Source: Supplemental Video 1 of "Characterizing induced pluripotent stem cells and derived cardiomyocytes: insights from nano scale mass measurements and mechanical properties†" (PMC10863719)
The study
The authors use atomic force microscopy to measure the stiffness and mass of single human induced pluripotent stem cells (iPSCs, line SKiPS-31.3) and cardiomyocytes derived from them (iPSC-CMs).

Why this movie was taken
It illustrates the cell attachment step of the mass measurement. Cells were detached, singularized and dispensed in culture medium in an uncoated glass-bottom dish. A hollow microfluidic cantilever with a 4 µm aperture at its tip is positioned above a cell and negative pressure is applied; mass is calculated from the cantilever's resonance frequency with and without a cell. The cells are probably iPSC-CMs (the related figure shows these), but the video caption does not say. Single panel, apparently transmitted light; no fluorescent marker is described, and the green tint is not explained. The large dark bar entering from the top is the cantilever. The focal plane is kept fixed while the cantilever can be moved. Described as real time; no clock or scale bar.

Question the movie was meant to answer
How does the chosen cell behave relative to the cantilever when suction is applied and the cantilever is moved?

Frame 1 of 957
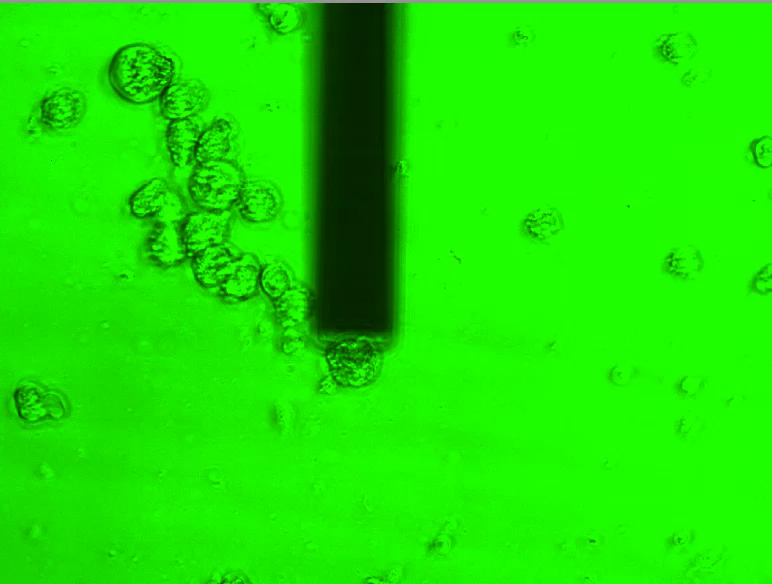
These are human cells, probably iPSC-derived cardiomyocytes, freshly stripped from their substrate. A spread cardiomyocyte is held flat by integrin adhesions and to its neighbours by cadherin junctions; once enzymes or chelation cut those links, the contractile actin cortex generally pulls the cell into a sphere. Most cells here fit that state: rounded, coarsely granular inside, with no spread lamellae. Separation is incomplete, since about a dozen cells remain in a branching chain beside the cantilever, through leftover junctions, sticky debris or simply settling together. One isolated cell carries a smooth, clear lobe that could be a bleb or a second, damaged cell, and the small, faint bodies are probably fragments or dying cells.

The uncoated glass offers little purposely supplied matrix, so these cells should be only weakly attached. The experiment asks whether suction through a 4 µm aperture, much narrower than a cell, can seal against the membrane and cortex and hold a cell without swallowing it; its mass would then lower the cantilever's resonance frequency.

One rounded, granular cell now lies at the cantilever's free end, partly beneath it, with a small body at its margin. Its outline shows no obvious stretching, but a single frame cannot tell whether it is captured or still resting on the glass; moving the cantilever will.

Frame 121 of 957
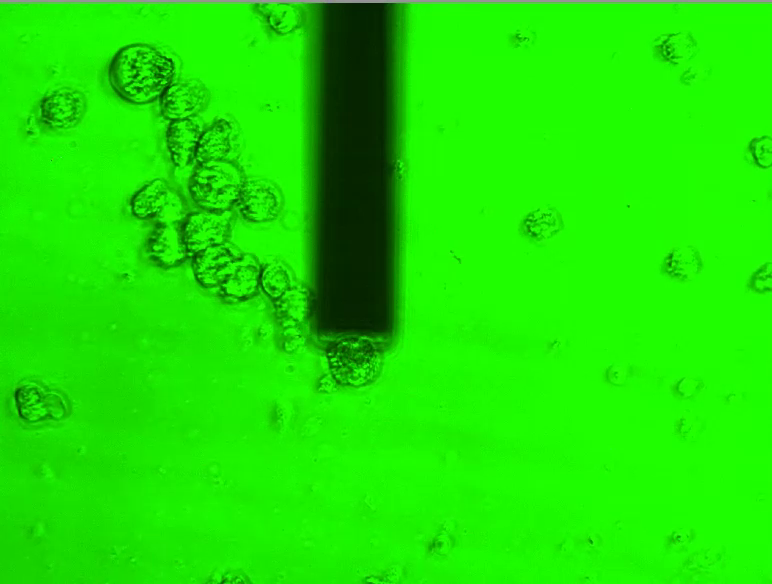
The target cell and its neighbours have held their positions, so the captured-or-resting question stays open. The cantilever has not moved either, and a cell sitting on glass would look the same as one sealed to the aperture. The granules inside the target cell look slightly rearranged and its upper flanks a little better defined, but this is small enough to be a slight change in height or focus. Nothing shows its membrane being drawn inward or its body shrinking, as it would if the cortex were giving way.

The larger free cells and the chain stay in place while a few small, faint bodies near them shift slightly. The cells have therefore probably settled on the glass, held by weight and weak contact, while lighter debris drifts with the medium. Any suction flow is too local or too weak to drag neighbouring cells. No contraction is evident, although brief twitches could be missed, so this does not settle whether these are cardiomyocytes.

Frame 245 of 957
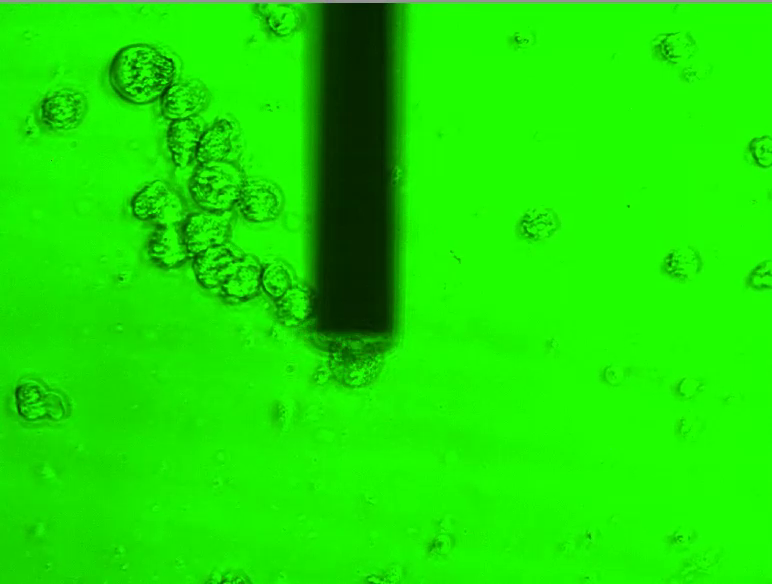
Medium is probably already being drawn toward the aperture. The small bodies below the chain's nearest cell creep toward the tip over much of this interval and slip under its edge by about frame 237, while that cell and the rest of the chain stay put. A pull that weakens steeply with distance would move light fragments and spare settled cells, though drifting debris could look similar. Over the same period the target turns slightly: its granules rearrange and the small flank body changes place along its margin. It can evidently roll a little, as expected with weak attachment to uncoated glass.

Then, abruptly at frame 245, the target's granules and lower margin fade while the chain stays sharp. The cantilever's edges neither shift nor soften, so the cantilever itself has probably not changed height. The faded outline is overlaid by a faint dark band closer to the tip, as if the cell were caught moving during one exposure; a small change in the cell's own height could also blur it. It is not swallowed, although a small membrane tongue in the aperture would be hidden, so capture remains unproven. One free cell farther away also shifts slightly.

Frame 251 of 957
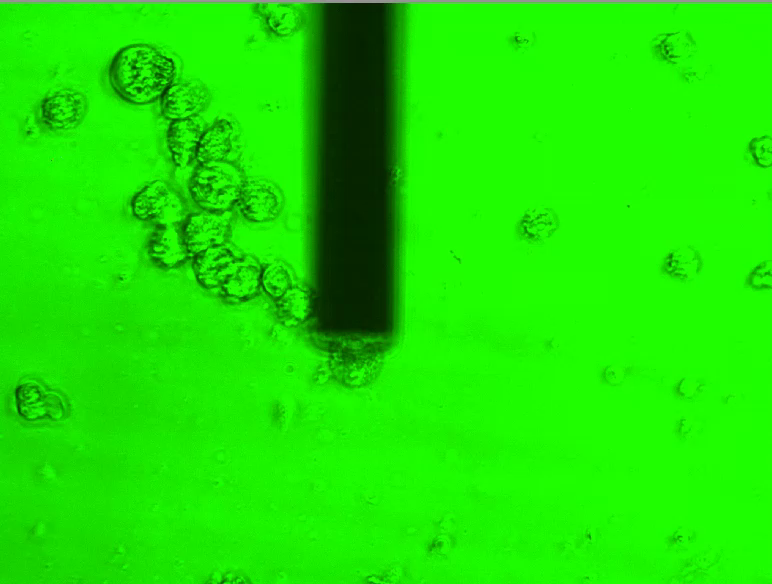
The target cell's state cannot be followed over these six frames, because the camera picture is not renewed and is only stored again with slightly different compression. The faded outline at the old position and the fainter band near the tip therefore record the same instant as before, and say nothing about whether that state lasts. A movement quicker than the picture's refresh would go unseen.

The small flank body still sits beside the cell and the chain keeps its place, but only because this is the same moment. The exposed outline is no narrower, so the cortex again shows no sign of giving way. Capture is still untested.

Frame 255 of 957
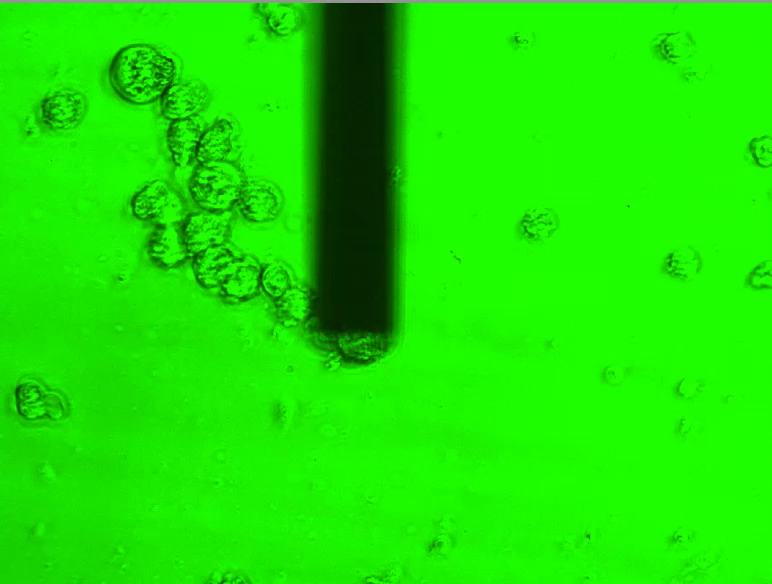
Suction has probably just captured the target cell: it appears tucked against the cantilever and farther beneath its tip, while the cantilever itself stays put. The change completes in a single refresh of the picture; the lower margin has moved inward by about 40 percent of the cell's width and the exposed part is about half as long. This is far too fast for crawling and fits a cell with weak hold on uncoated glass being drawn to the aperture. The small flank body travels inward with it, by less than the margin, which supports their attachment and points to whole-cell displacement with some rotation. A cardiomyocyte twitch could be this quick, but would more likely shorten the cell in place.

The cell keeps roughly its width, with a crisper, darker margin, so wholesale swallowing is unlikely; flattening against the tip or a hidden membrane tongue remains possible. The chain stays behind, showing no strong link. The faded, doubled outline just before probably caught the start of this jump. Moving the cantilever must still test the hold.

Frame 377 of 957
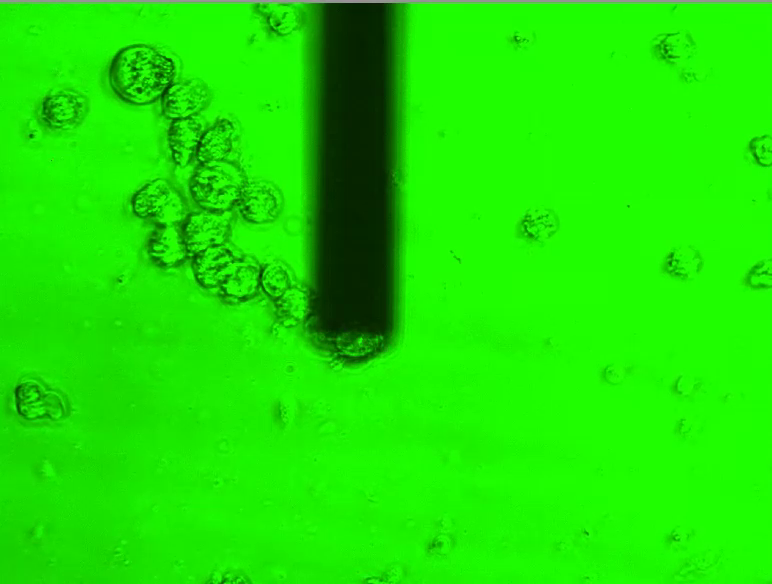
The target cell stays pulled in against the tip and settles there, so the earlier jump was a lasting change of position and not a twitch that relaxed. Soon after the jump it shifts slightly more, with its granules rearranged and its lower edge darkening into a crescent. The small flank body becomes less distinct and ends up nearly tucked against that edge, so the two have probably turned or pressed together under the tip. After that the cell changes little.

A fast displacement followed by slight settling fits suction balanced by the cell's tense cortex. In micropipette studies, cells that fail to resist keep flowing inward; here the exposed part does not keep shrinking, although a short tongue in the aperture would be hidden. Neighbouring cells remain in place, so any pull stays local. The cantilever has not moved, so a firm hold is likely but still untested.

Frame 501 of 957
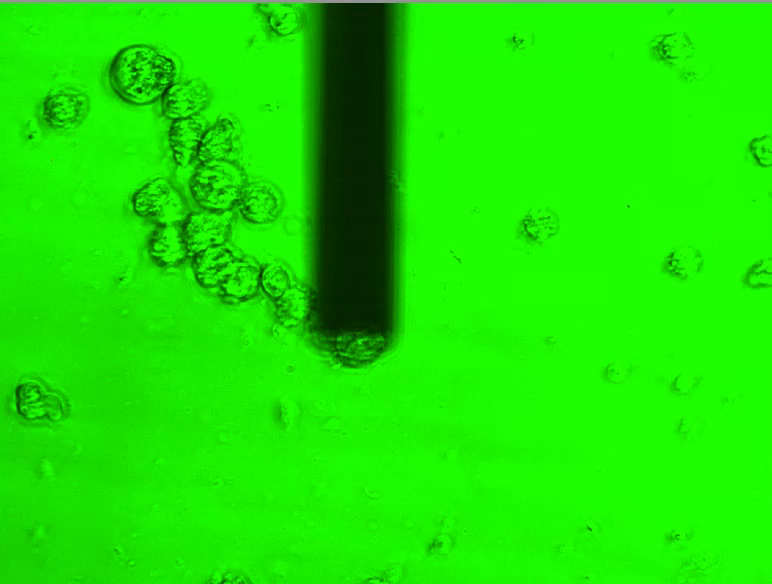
The target cell stays held at the tip but starts to shift reversibly in its seat. From about frame 393 its exposed part grows slightly fuller and its dark lower crescent breaks up; by about 450 most of this has reversed, and by the end it is fuller again. The lower margin moves only a few percent of the cell's width each time. The small flank body remains visible at the margin, so the cell rocks or changes shape around its contact and does not roll that body out of sight.

The cantilever's edges and the chain stay still during these swings, so the change belongs to the target or to the pressure acting on it. Small fluctuations in suction could let the cell bulge and draw it back; a slow contraction or rocking on the aperture is also possible, and the movie shows neither pressure nor membrane. Each swing builds over several pictures, unlike a brisk twitch. The exposed part never becomes smaller than at the start, which argues against the cell flowing into the aperture.

A few free cells and fragments drift slightly, as expected with weak attachment. The cantilever has not visibly moved, so the hold remains untested.

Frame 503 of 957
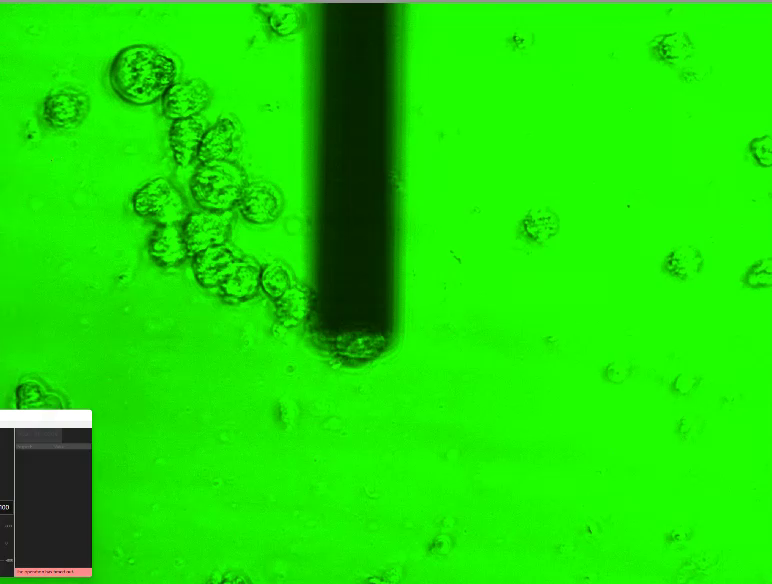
The target cell takes a small step back toward its earlier, more tucked shape. Between these two frames its lower margin moves inward by about 2 percent of the cell's width and its granules partly return to the pattern seen midway through the last interval. The chain changes much less and the cantilever does not move, so this is a real change at the tip, another reversal of the slow swings. A slightly stronger pull, or the cell rocking on the aperture, would explain it; the pressure is not shown. The step is small enough to fit a cell held near balance between suction and its cortex.

A software window now covers the lower part of the free cell with the clear lobe, so that cell's partial loss from view is not detachment or lysis. The operator may be adjusting the pressure or the cantilever, but the visible part of the window does not show which, so its timing cannot be taken as the cause of the step.

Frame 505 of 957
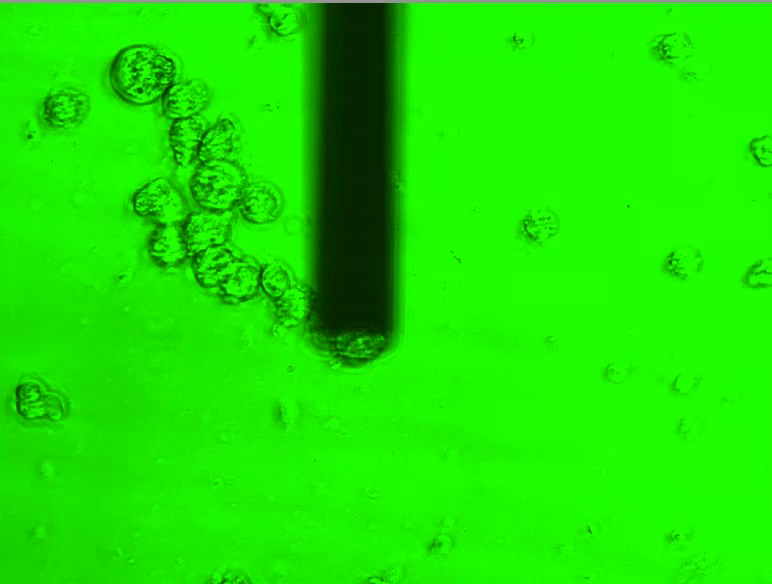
The target cell's response cannot be judged over these two frames, because the camera picture is the same in both and only the software window has gone. Its unchanged seat, granules and margin therefore do not show a steady hold, nor that a command to the pressure or cantilever failed to reach it. The next refreshed pictures have to show that.

The free cell with the clear lobe is whole again now that the window is gone, confirming that it was only covered. Its granular body and smooth lobe remain joined, with a continuous outline around both. The lobe has persisted since the start. A new actin cortex can form under a bleb and pull it back within a few minutes [PMC5709380], so a bleb of that kind might simply outlast this movie; a stalled bleb or an attached, damaged cell remains possible.

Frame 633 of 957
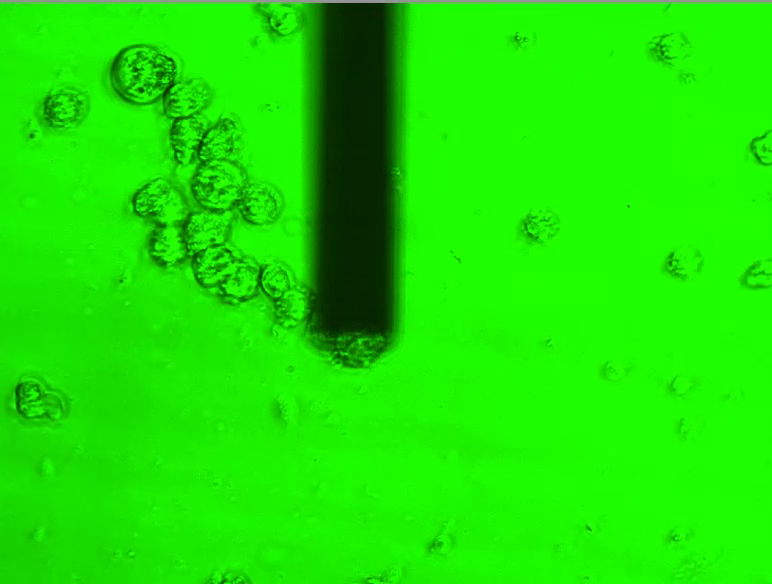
The target cell stays held at the tip and continues its slow, reversible swings before settling fuller. Its lower margin moves out by about frame 537, partly back by about 560, then out again from about 580 and stays there. The small flank body remains as a bright patch at the margin, while the granules regroup from an elongated band into a more compact patch. The swings are unevenly spaced and each builds gradually, so they do not look like regular beating; fluctuating suction, rocking on the aperture or slow contraction could each produce them. The final fuller state would fit slow viscoelastic adjustment, a small roll or somewhat weaker suction. The cell is not visibly drawn farther in, so its cortex still appears to resist entry.

The chain keeps its arrangement, including the cell nearest the tip, so the target's swings are not transmitted to it. Several small bodies and one free cell beyond the cantilever creep slightly while other free cells stay put, which suggests uneven, weak attachment to the glass. The cantilever remains still, so the hold is still untested.

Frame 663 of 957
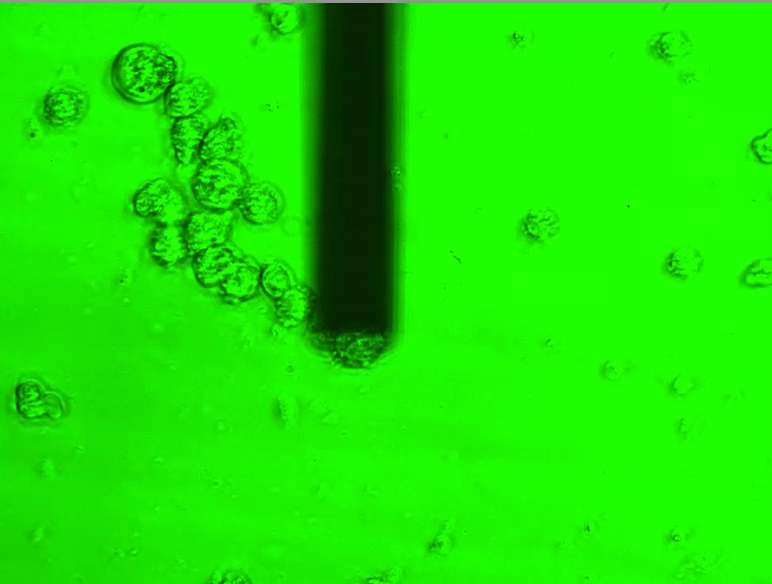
The target cell has nearly stopped re-seating and stays held at the tip, with its exposed part about as full as before and its lower margin in almost the same place. Its granules look slightly more evenly spread, but the difference is small enough to be a slight change in tilt or focus. The slow swings have therefore died down, as expected if suction and cortex are close to balance. A cell merely resting against a still tip would look the same for most of this interval.

In the last picture the stillness ends. The cantilever's edge shifts slightly, and the far end of the chain, the isolated cell on its far side and a free cell near the cantilever's base all slip a little toward that base, while distant cells stay put. A cantilever beginning to rise and draw medium beneath it would move weakly attached cells this way, though one small step cannot prove it. The target is neither released nor drawn farther in as this starts, and the chain keeps its arrangement.

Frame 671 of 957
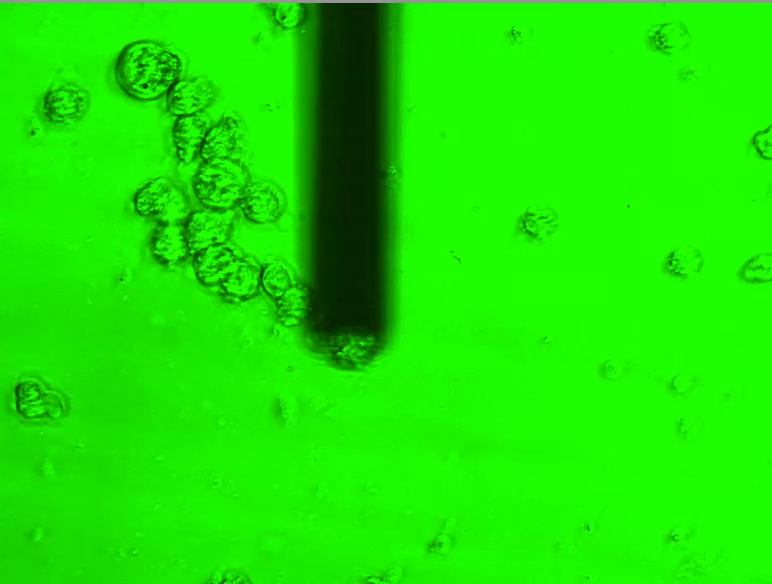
The target cell is probably being lifted off the glass with the cantilever, the first real test of the hold. Within eight frames its granules and margin soften progressively in step with the cantilever's edges, while the chain cells stay sharp in the fixed focal plane. The cell keeps its place at the tip and is not left behind in focus, as expected if suction holds it more strongly than the uncoated glass does. Pressing downward or shading could also soften it, so a higher lift should settle the matter.

The far end of the chain and a few free cells near the cantilever's upstream part shift slightly, several of them toward it. Medium drawn in beneath a rising cantilever would do this to weakly attached cells, which favours lifting. The chain's cell nearest the tip stays put and sharp enough to follow, so no firm junction ties it to the target. The target is not visibly drawn farther in, so its cortex seems to bear the load so far.

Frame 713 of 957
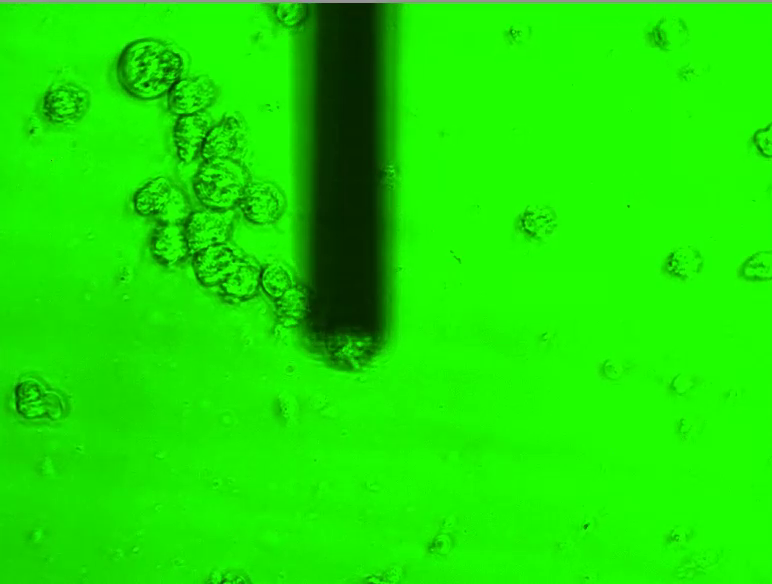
The target cell stays at the tip after the probable lift, with no sign of slipping off, dropping back to the glass or being drawn farther in. Its granules and lower margin remain soft, as do the cantilever's edges, while most of the chain stays sharp. The new height therefore seems to be held, with suction and cortex still near balance. The granules look slightly regrouped, which could be a small tilt of the cell on the aperture. The cantilever may also have edged very slightly toward the chain, but this is too little to test the hold, and a modest lift could still leave the cell touching the glass.

The large round cell at the chain's far end shifts slightly toward the cantilever, and one distant free cell changes its granule pattern as if rolling in place. Both fit weakly attached cells nudged by residual flow. The cell nearest the tip stays with the chain, so the target still shows no firm link to it.

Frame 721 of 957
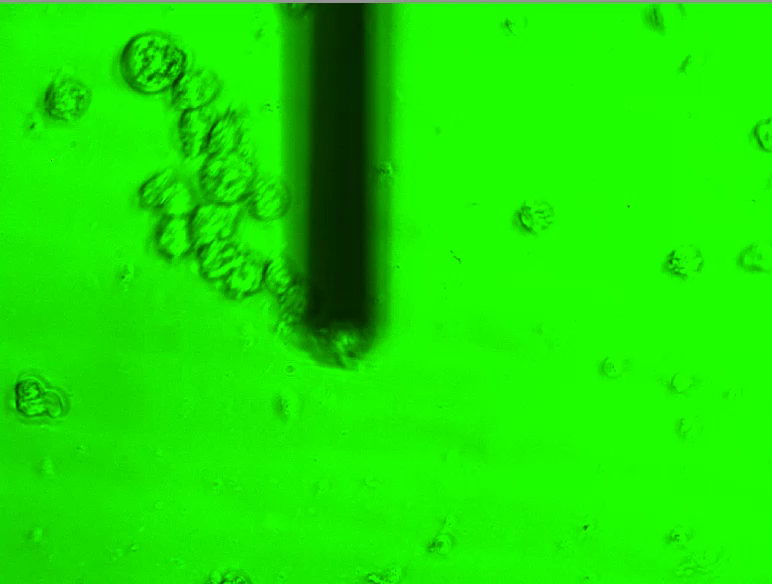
The target cell is probably being lifted farther and staying with the cantilever, the strongest sign so far that suction outcompetes its grip on the uncoated glass. Its granules and lower margin soften again as the cantilever's edges blur much more, yet the cell neither drops back into focus nor slips off the tip. Its outline is now too soft to tell whether its cortex is being drawn inward.

The chain, mostly steady until now, moves almost as one, mainly toward the cantilever's base and slightly inward. Its cells streak along that direction and keep their neighbours. A nearby unconnected cell slides toward the base too, so the flow carries separate cells as well and only weakly tests the chain's contacts. Cells on the opposite side also move toward the base and slightly inward, while several distant cells stay put. That pattern favours medium filling the space beneath a rising cantilever, and probably beneath the larger chip that carries it, over a tether to the target; the chain cell nearest the tip shifts least. Pressing downward would tend to push medium outward, so it now looks unlikely.

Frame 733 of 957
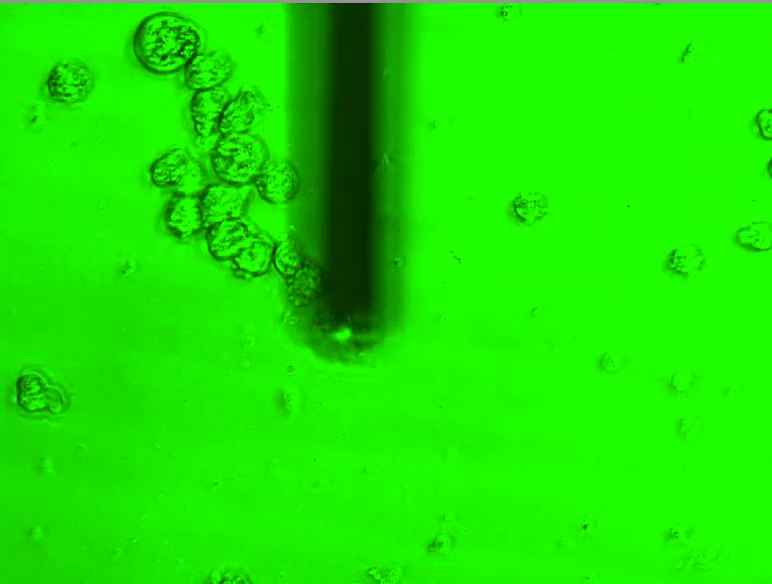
The target cell probably rises farther with the cantilever, still held by suction. Its granules dissolve into blur around a concentrated bright spot as the cantilever's shadow broadens. A rounded cell out of focus can act as a weak lens and make such a spot. Light through the aperture could too, but an empty, out-of-focus cantilever in the study's release movie shows no such spot, although it is defocused differently. The cell is not seen dropping back onto the glass, although its outline is now too faint to judge its cortex or confirm the hold directly.

The chain keeps sliding toward the upstream part of the cantilever, fastest at first, then regains sharp detail as it slows. Its cells keep their neighbours, but a nearby unconnected cell slides almost as far, so shared flow explains much of this order and the contacts need bear little load. The members nearest the tip, which had lagged, now travel with the rest and past the target, arguing further against a tether. Free cells on both sides also shift, while the lobed cell moves much less, consistent with inflow that weakens with distance, and with uneven grip on the glass.

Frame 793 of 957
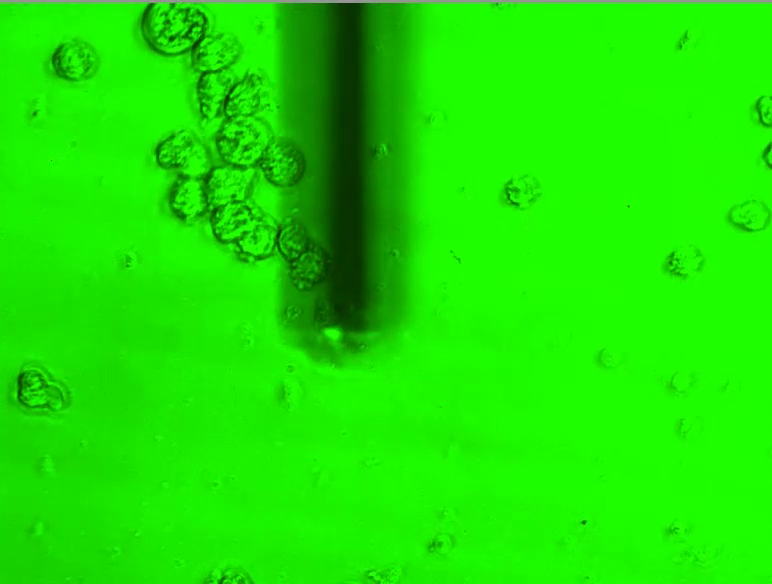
The target cell has probably been carried well clear of the glass, and the evidence is now stronger. As the cantilever rises further, its shadow spreads and thins enough for the glass beneath its edge to show through: the chain's nearest cells and small fragments are sharp there, but no focused cell of the target's size lies in the visible area around the tip. A dim, rounded shape emerges at the edge of the dark core just behind the tip. It is much smaller than the target and does not follow the tip's sideways shift, so it is probably a fragment or small cell on the glass, perhaps debris that had slipped under the tip. A left-behind target should also have reappeared, unless still hidden under the core or swept along with the chain. The bright spot persists and shifts with the tip, but the target's cortex can no longer be judged.

The chain barely moves at first, then advances mainly as the shadow broadens, with a smaller step near the end. It keeps its order as free cells slide with it, so shared flow beneath the rising cantilever is enough to explain the movement. One distant free cell hardly moves while others farther out shift, so uneven grip on the glass matters as well as distance.

